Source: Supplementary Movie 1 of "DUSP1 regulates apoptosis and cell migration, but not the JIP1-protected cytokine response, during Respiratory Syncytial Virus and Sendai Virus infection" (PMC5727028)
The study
The authors raise or silence DUSP1, a phosphatase known from other settings to act on the kinases JNK and p38, in human A549 lung epithelial cells, infect the cells with respiratory syncytial virus (RSV) or Sendai virus, and test which parts of the cell's response depend on it.

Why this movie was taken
It is the live imaging used for single-cell tracking in two dimensions, in subconfluent cultures. Four panels are shown together: top left, control siRNA (siCtrl), non-infected; top right, DUSP1-specific siRNA (siDUSP1), non-infected; bottom left, siCtrl with RSV; bottom right, siDUSP1 with RSV. Infection was at a multiplicity of 3 for 8 h. The images are greyscale transmitted light; there is no fluorescent marker, so infected cells are not labelled individually. Images were taken every 5 min over 18 h on a Zeiss microscope. No clock or scale bar is visible, and the text below the panels is a printed caption.

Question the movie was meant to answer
Does silencing DUSP1 make any difference to the shape or movement of A549 cells, with or without RSV?

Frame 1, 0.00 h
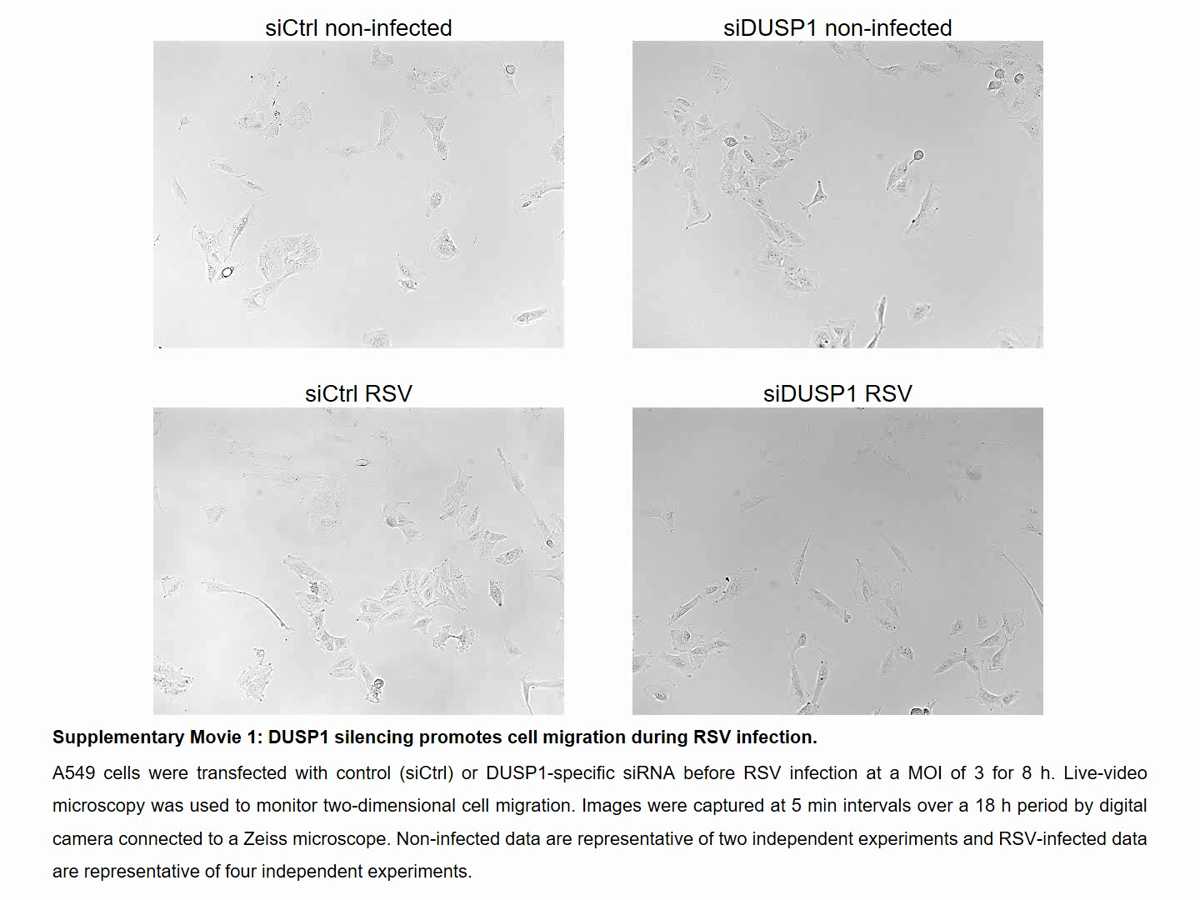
These are A549 cells, a line from a human lung adenocarcinoma, sparse enough to crawl as individuals. In a crawling cell, actin polymerisation pushes a thin lamella forward, new adhesions grip the substrate, and myosin contraction pulls in the rear. JNK and p38 can tune this machinery; in other cells, JNK phosphorylates the adhesion protein paxillin, and p38 acts on actin through MK2 and HSP27. RSV infection is known to activate both kinases, and DUSP1 would normally dephosphorylate them. Silencing it should therefore prolong their signal, and the four conditions ask whether that alters shape or movement, and whether infection is needed.

At the start, most cells in every condition are attached and spread, with open substrate around them. Their shapes already vary: broad, flat cells lie beside spindles, and one siCtrl RSV cell has a long thin process, perhaps a tail whose rear adhesions have not released. A few compact, round cells could be dividing, loosely attached or dying. Many siDUSP1 RSV cells look slender, but spindles occur in the other conditions too, and local density differs, so I would not yet credit the knockdown. I see no obvious syncytia or widespread detachment in the RSV cultures. Speed and direction cannot be read from one frame.

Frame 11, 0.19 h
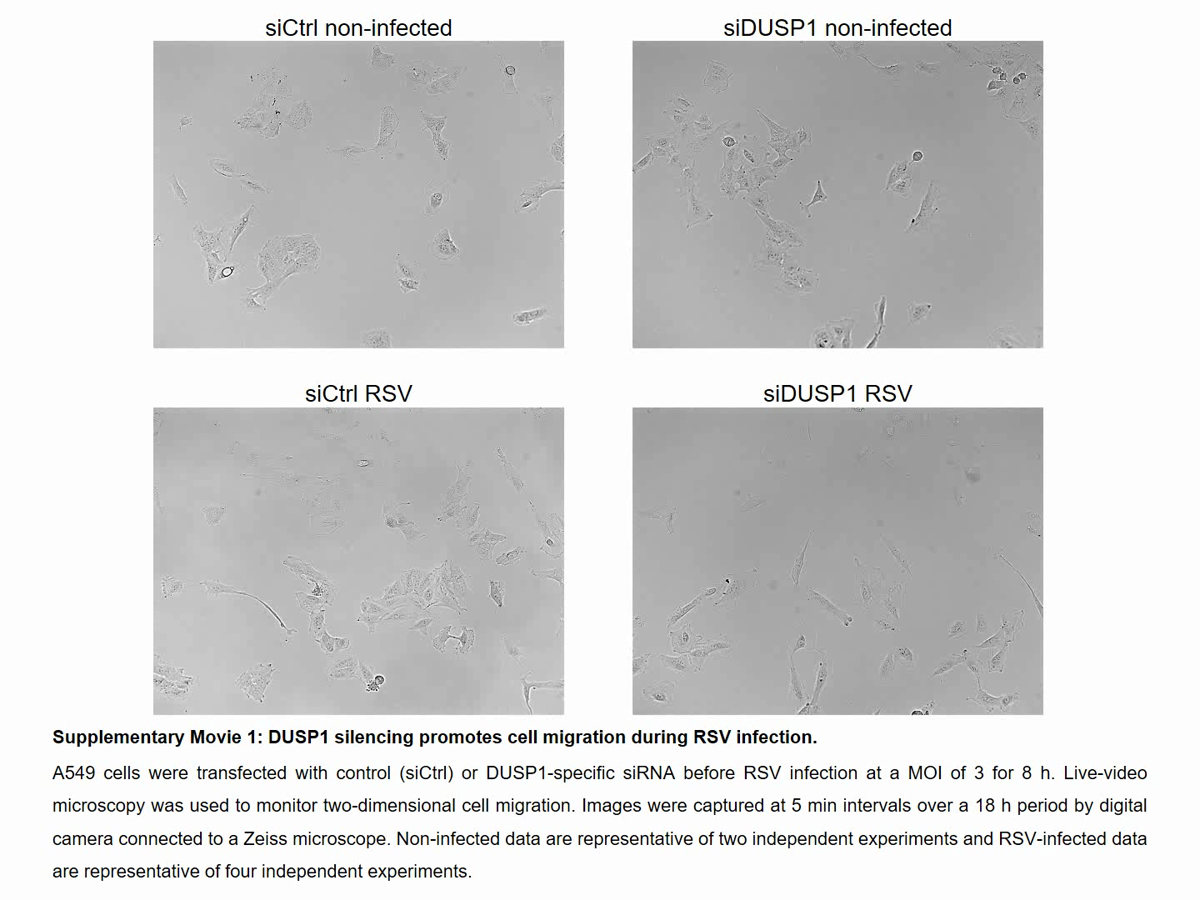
The cells are holding their adhesions and barely travelling in any condition, as expected over about eleven minutes. Cultured epithelial cells typically crawl roughly a few to a few tens of micrometres per hour, so one would shift only a fraction of its own length in this time. The broad siCtrl cells, the siDUSP1 spindles and the long process in siCtrl RSV all keep their outlines and positions, so that process is not a tail in rapid recoil. The general darkening is illumination, and the fainter lamella edges do not mean retraction.

The clearest change is in the siDUSP1 non-infected culture, where two neighbouring round cells in the group near the corner each pinch into a pair of smaller spheres within these minutes, while a third stays single. Simultaneous splitting of two round cells into equal halves fits cytokinesis, in which a contractile actomyosin ring divides a rounded mitotic cell within minutes; blebbing would rarely give such even pairs. Daughters that respread would confirm it. No effect of DUSP1 silencing or RSV on movement can be judged yet.

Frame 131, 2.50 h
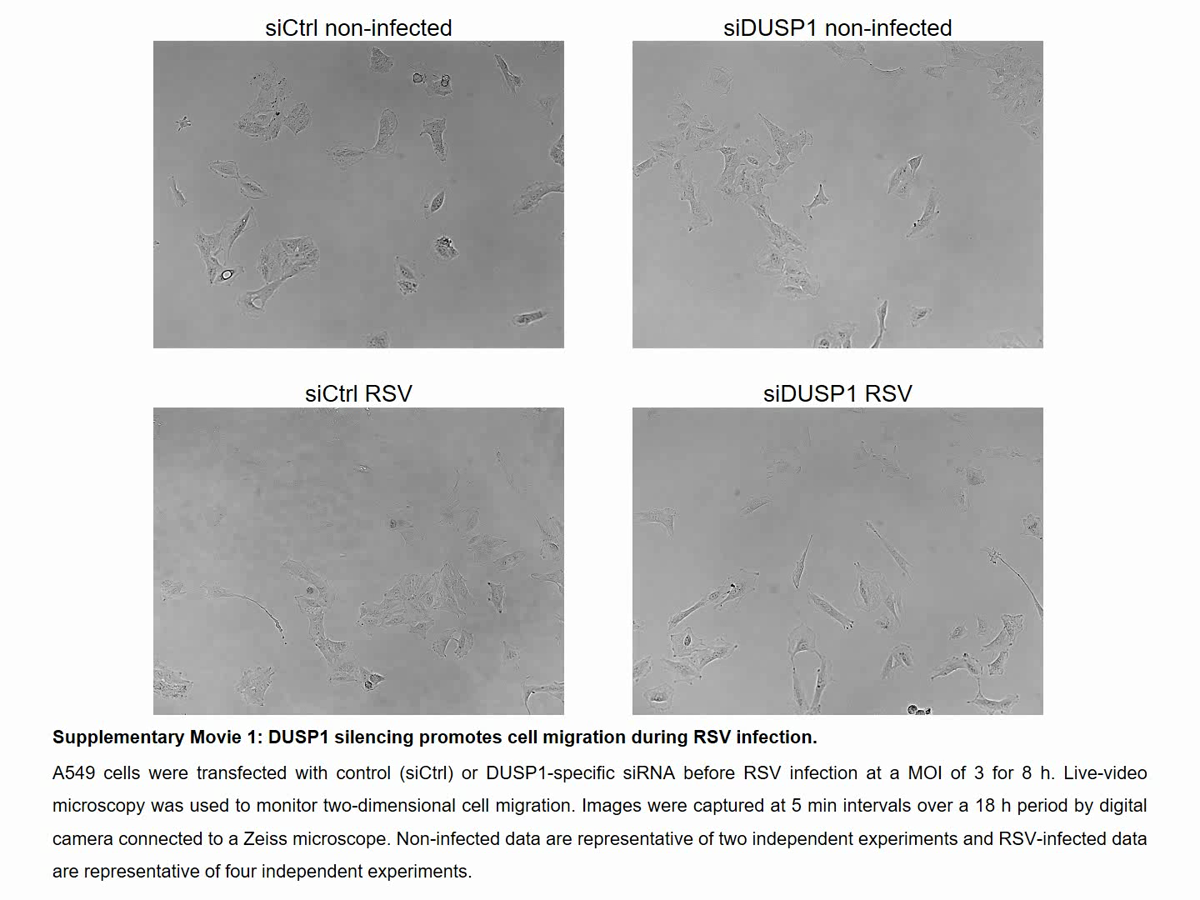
The cells are cycling and reshaping more than they are travelling. In siDUSP1 non-infected, the new daughters in the corner flatten into the group within about two hours, rebuilding adhesions and lamellae, and a round cell in the far cluster also splits and spreads. The isolated round cell behaves differently: it constricts into a close pair by about 0.6 h, but the pair closes up into one outline by about 1.5 h and spreads as a single triangular cell against its older neighbours. Its furrow may have regressed, which would leave one binucleate cell, or one daughter may hide behind the other. In siCtrl non-infected, the earlier round cell splits by 0.4 h and becomes an elongated pair, and two cells near the top round up, one already a doublet at the end. Division is therefore not particular to DUSP1 silencing.

In siCtrl RSV, a round cell beside a blebbing body forms a short chain of spheres near 0.8–1 h. An angular cell spreads from it while one dark sphere remains, so division and death are hard to separate there. The long process thins and leaves specks beyond its tip. Some siDUSP1 RSV spindles lengthen or shift slightly, yet most keep their places. No condition clearly moves faster so far.

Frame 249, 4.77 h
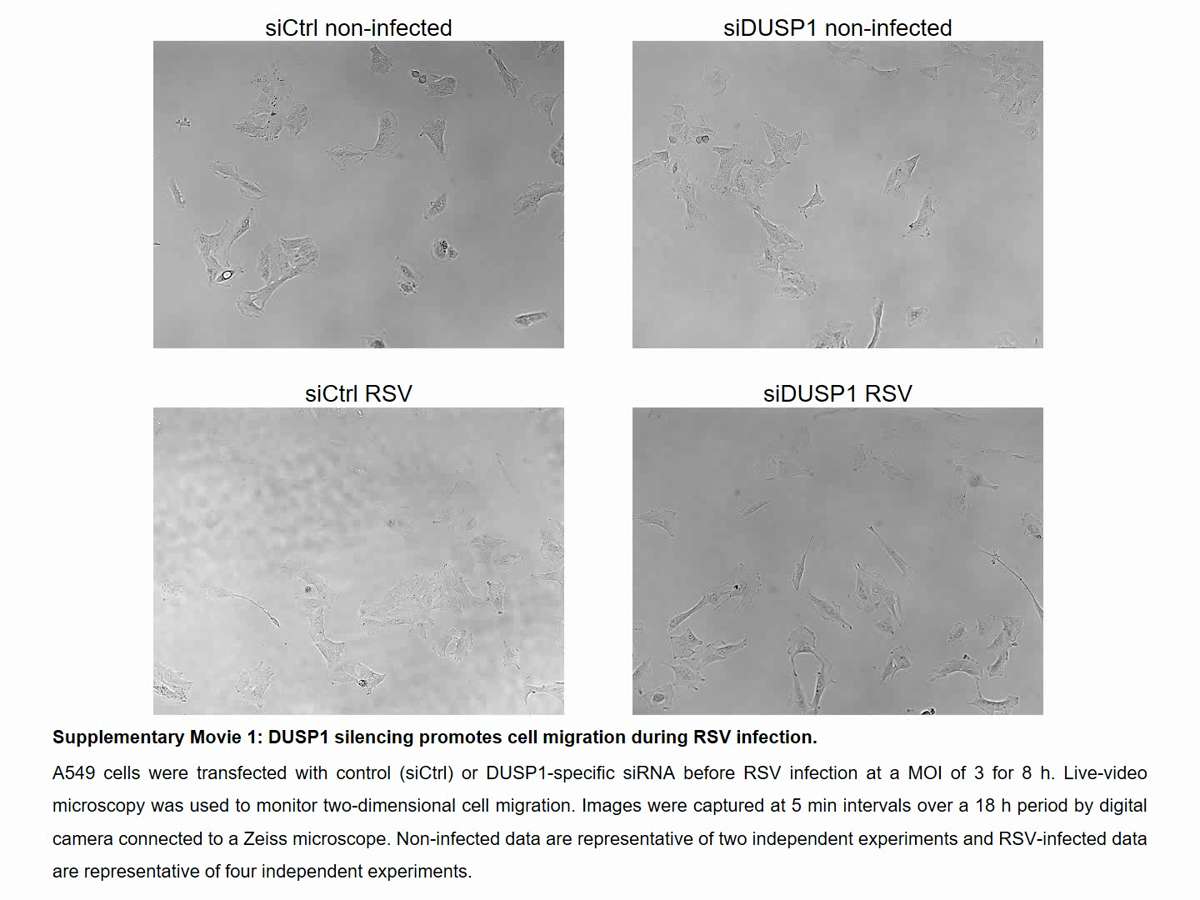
The cells are still mostly dividing and respreading, with only short displacements. In siDUSP1 non-infected, several cells contract in the cluster farthest from the isolated group from about 3.3 h. One of them becomes a sphere by 3.9 h, elongates and splits into a close pair by 4.8 h, the sequence and roughly one-hour length expected of mitosis. The isolated triangular cell keeps flattening against its older neighbours and still shows one outline. In siCtrl non-infected, the doublet near the top respreads, while its neighbour stays round until about 3.3 h and then divides into a small pair. The bright round cell at the lower left stays round throughout, longer than mitosis usually takes, so it is more likely poorly attached, arrested or dying.

In siCtrl RSV, the bowed process shortens and straightens, probably because contractile tension is taking up slack as its end slips. Dark spheres beside and on the spread cells persist, arguing against ordinary mitosis. In siDUSP1 RSV, a rounded cell flattens and two neighbours draw together, but most spindles stay near their starting positions. Infection is not visibly stopping adhesion, and no DUSP1-dependent gain in migration is clear yet.

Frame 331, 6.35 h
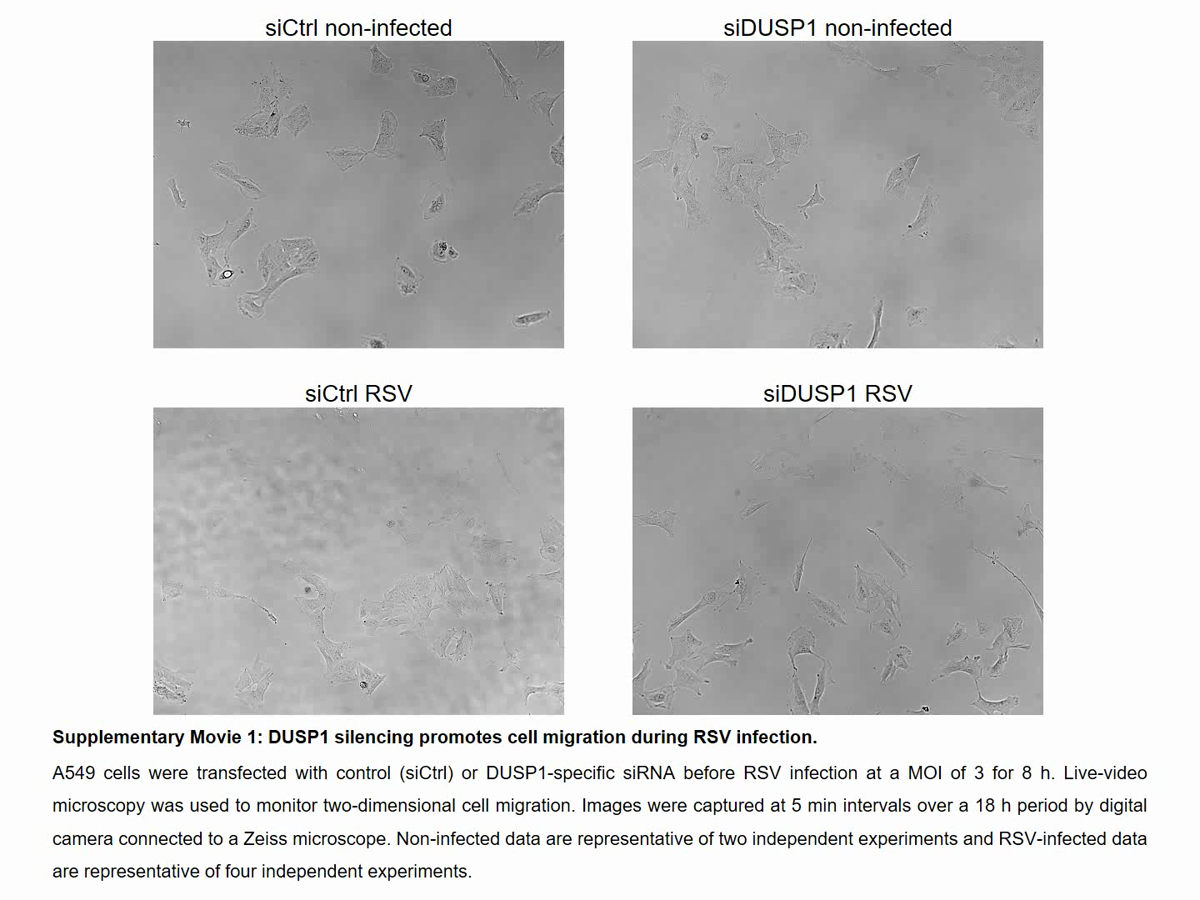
The cells are mostly finishing earlier divisions and remodelling in place, and few have travelled far. The daughters do not always reattach together. In siCtrl non-infected, one member of the doublet near the top has spread while its sister is still round beside it; in the far siDUSP1 non-infected cluster, one daughter has become a slim spindle and the other stays a sphere. Respreading needs new integrin adhesions and actin lamellae, so the sisters may differ in how soon they regain contact with substrate, and the lag is not particular to silencing. The other compact profiles in that cluster flatten. The bright round siCtrl cell beside the spread cluster still has not flattened, so arrest, poor attachment or death remains likelier than mitosis.

In siCtrl RSV, the long process looks thinner and more beaded while its tip barely shifts. Membrane and cytoplasm are probably gathering into swellings as tension falls or the process withdraws. The round profiles on or beside spread cells persist.

In siDUSP1 RSV, one upright spindle narrows, and a cell near the upper edge spreads into an angular form, so adhesion and protrusion remain active. Most neighbours hold their ground; these are shape changes, not yet a clear migration advantage.

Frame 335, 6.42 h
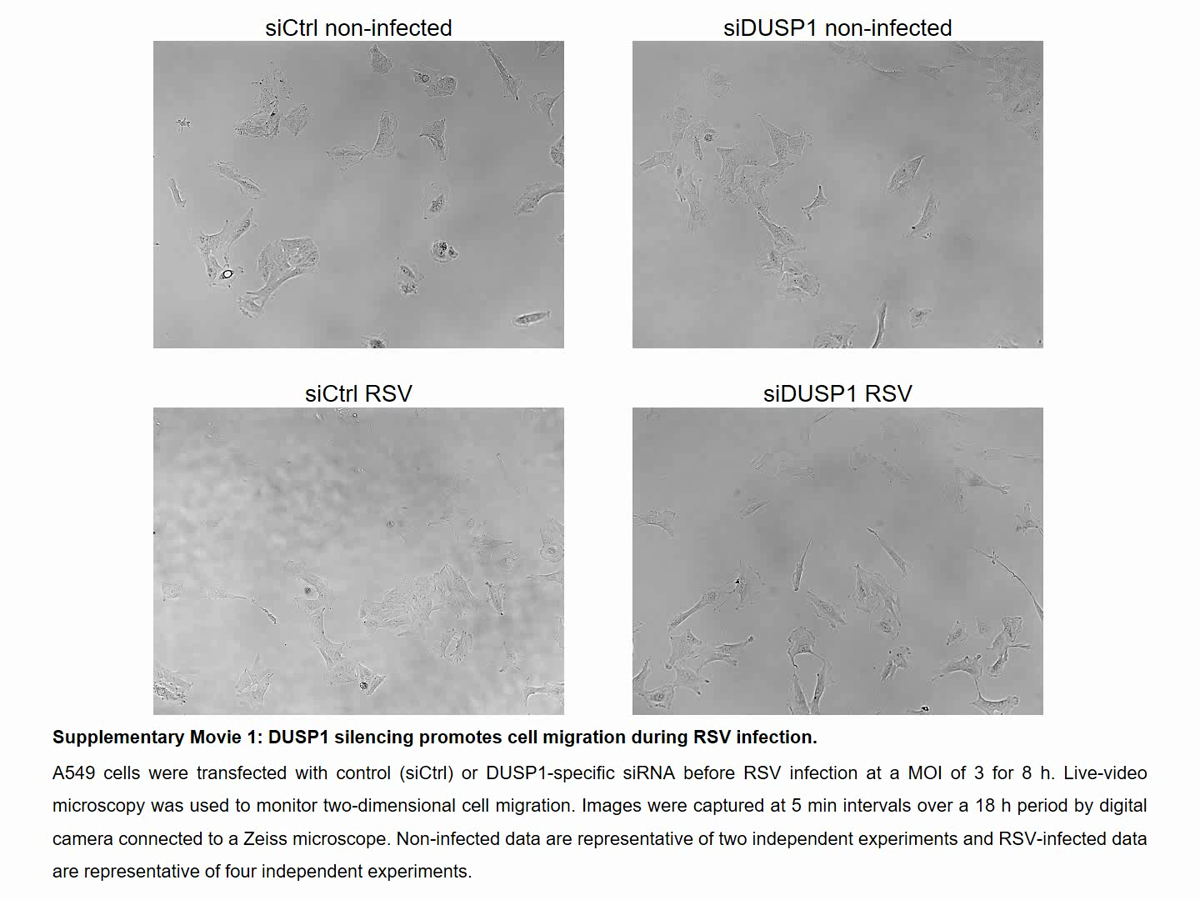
The cells hold their shapes and adhesions in all four conditions, which is what about four minutes should allow: adhesions and lamellae can turn over in that time, but an A549 cell crawling at typical speeds would advance only a micrometre or two. In siDUSP1 non-infected, the small branched cell, the separated pair and the upright spindle all shift slightly the same way, with the rest of that culture. That is a shift of the field, not coordinated migration, and single-cell tracks should be corrected for it.

In siCtrl non-infected, the thin link between two spread cells persists, so it is a stable contact or perhaps a leftover bridge between daughters. The bright round cell still has not flattened. In siCtrl RSV, the long process keeps its tip in place, ruling out rapid recoil here. The siDUSP1 RSV spindles stay put, so this interval adds no evidence for a DUSP1 effect on movement.

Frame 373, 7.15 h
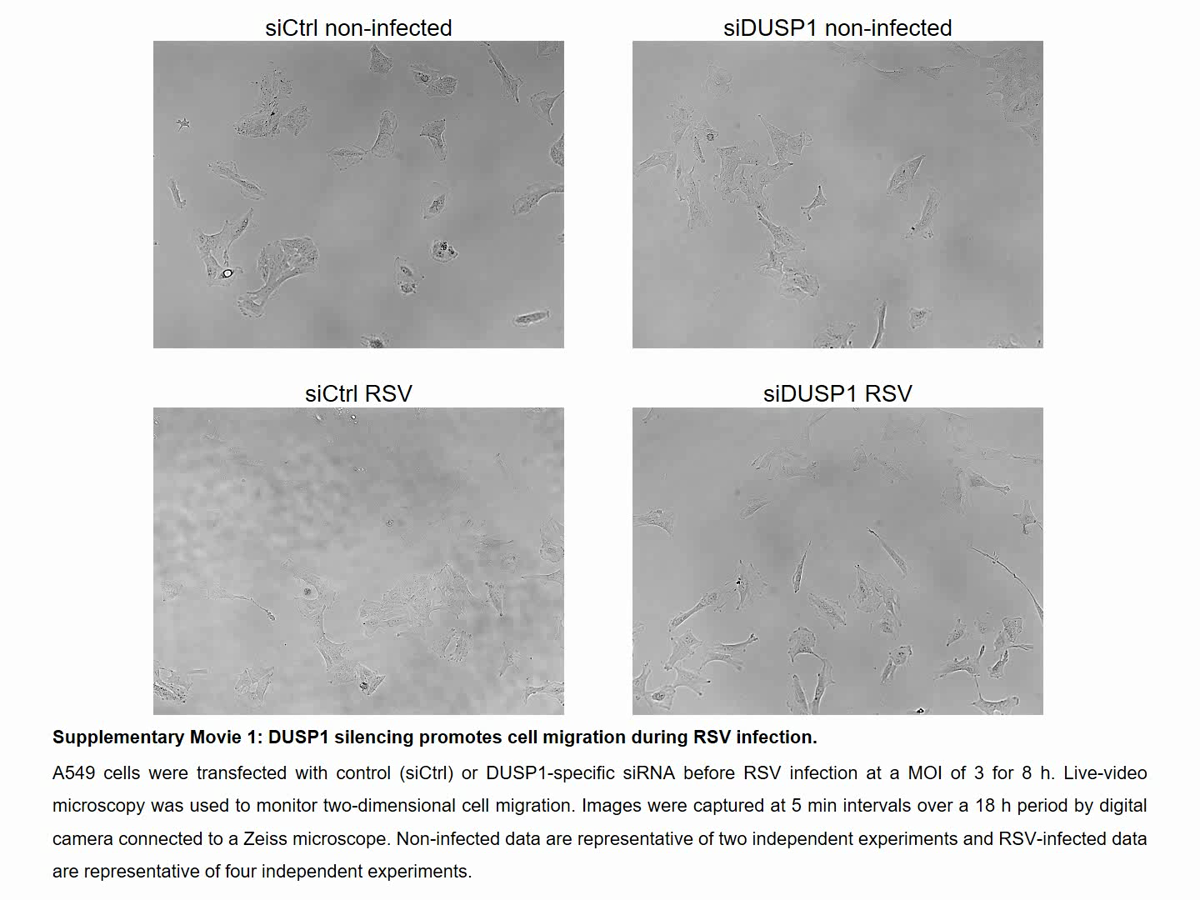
The cells mostly remodel in place over these 44 minutes, and the most obvious reshaping is in siDUSP1 RSV. Near its lower right edge, an arched cell pushes up a slim upright process between its neighbours: a knob appears on its back by about 6.7 h and lengthens steadily. Growth from a tip with the cell body still behind fits actin-driven protrusion, the first step of a crawl, although a process can also be withdrawn again. A nearby compact cell gains a rounded upper end, and two overlapping spindles in the lower left group draw apart. Protrusion in some places and contraction in others, with adhesions turning over, could produce this without much net travel. I see no division there.

The isolated siDUSP1 RSV spindles remain almost stationary, so remodelling is uneven within the culture. In siCtrl RSV, the long process and the persistent round profiles barely change. Both non-infected cultures also stay largely in place, and the siCtrl link between spread cells holds or only thins. The siDUSP1 RSV reshaping is suggestive, but uneven density favours contact changes there, and it does not establish faster migration.

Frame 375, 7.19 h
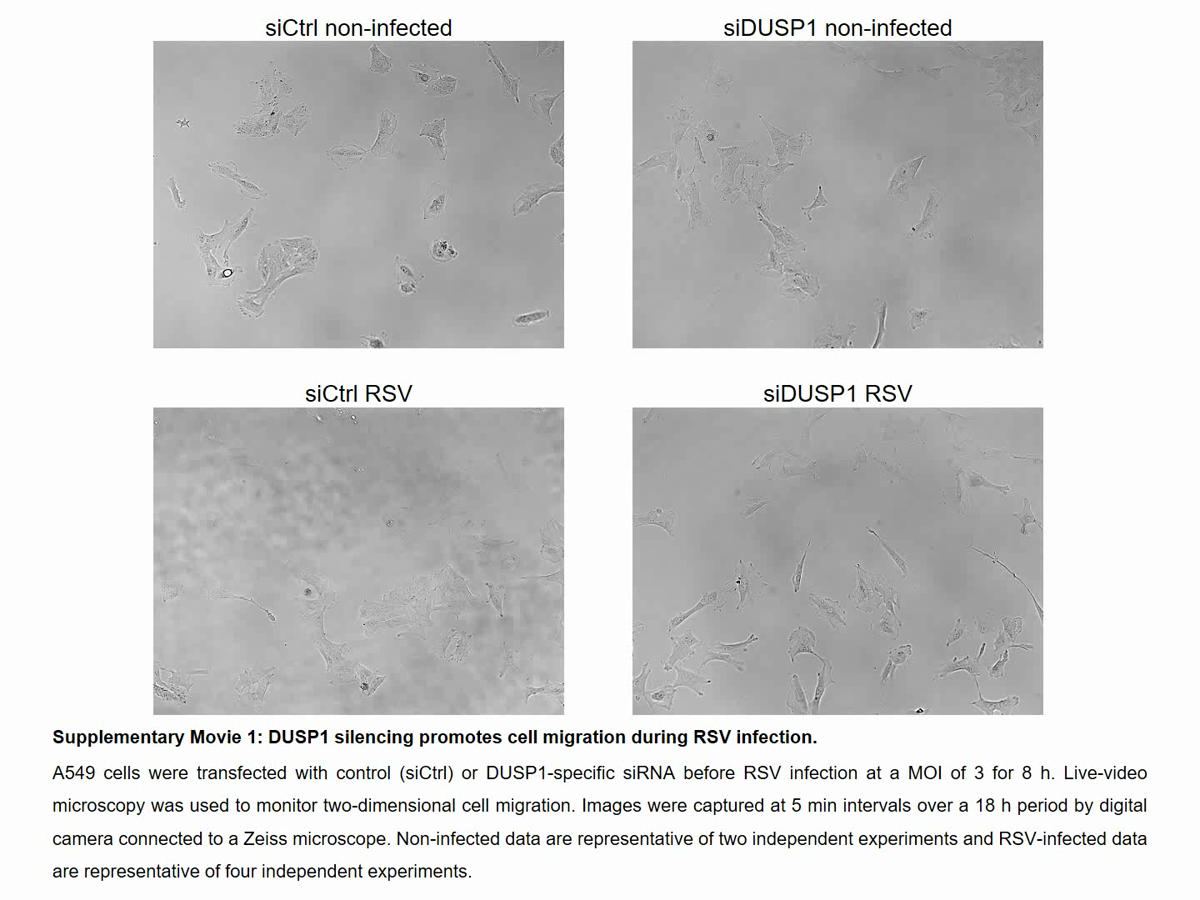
The cells stay in place and keep their shapes in all four conditions over these two to three minutes, as expected when crawling depends on adhesions that take minutes to tens of minutes to turn over. The interval is shorter than the stated 5 min between images, so it cannot reveal a difference in speed. The overall brightening is illumination, not cell spreading.

In siCtrl non-infected, the two spread cells stay tip to tip with little change. The bright round cell has not flattened, and a separate compact cell keeps its dark, clumped contents without visibly fragmenting. That cell may be stressed or dying, but it is not breaking apart here.

In siDUSP1 RSV, the slim upright process near the lower right still stands between its neighbours, so it is neither growing fast nor recoiling, and the isolated spindles stay put. The long process in siCtrl RSV is also unchanged. Nothing here adds evidence for a DUSP1 effect on shape or movement.

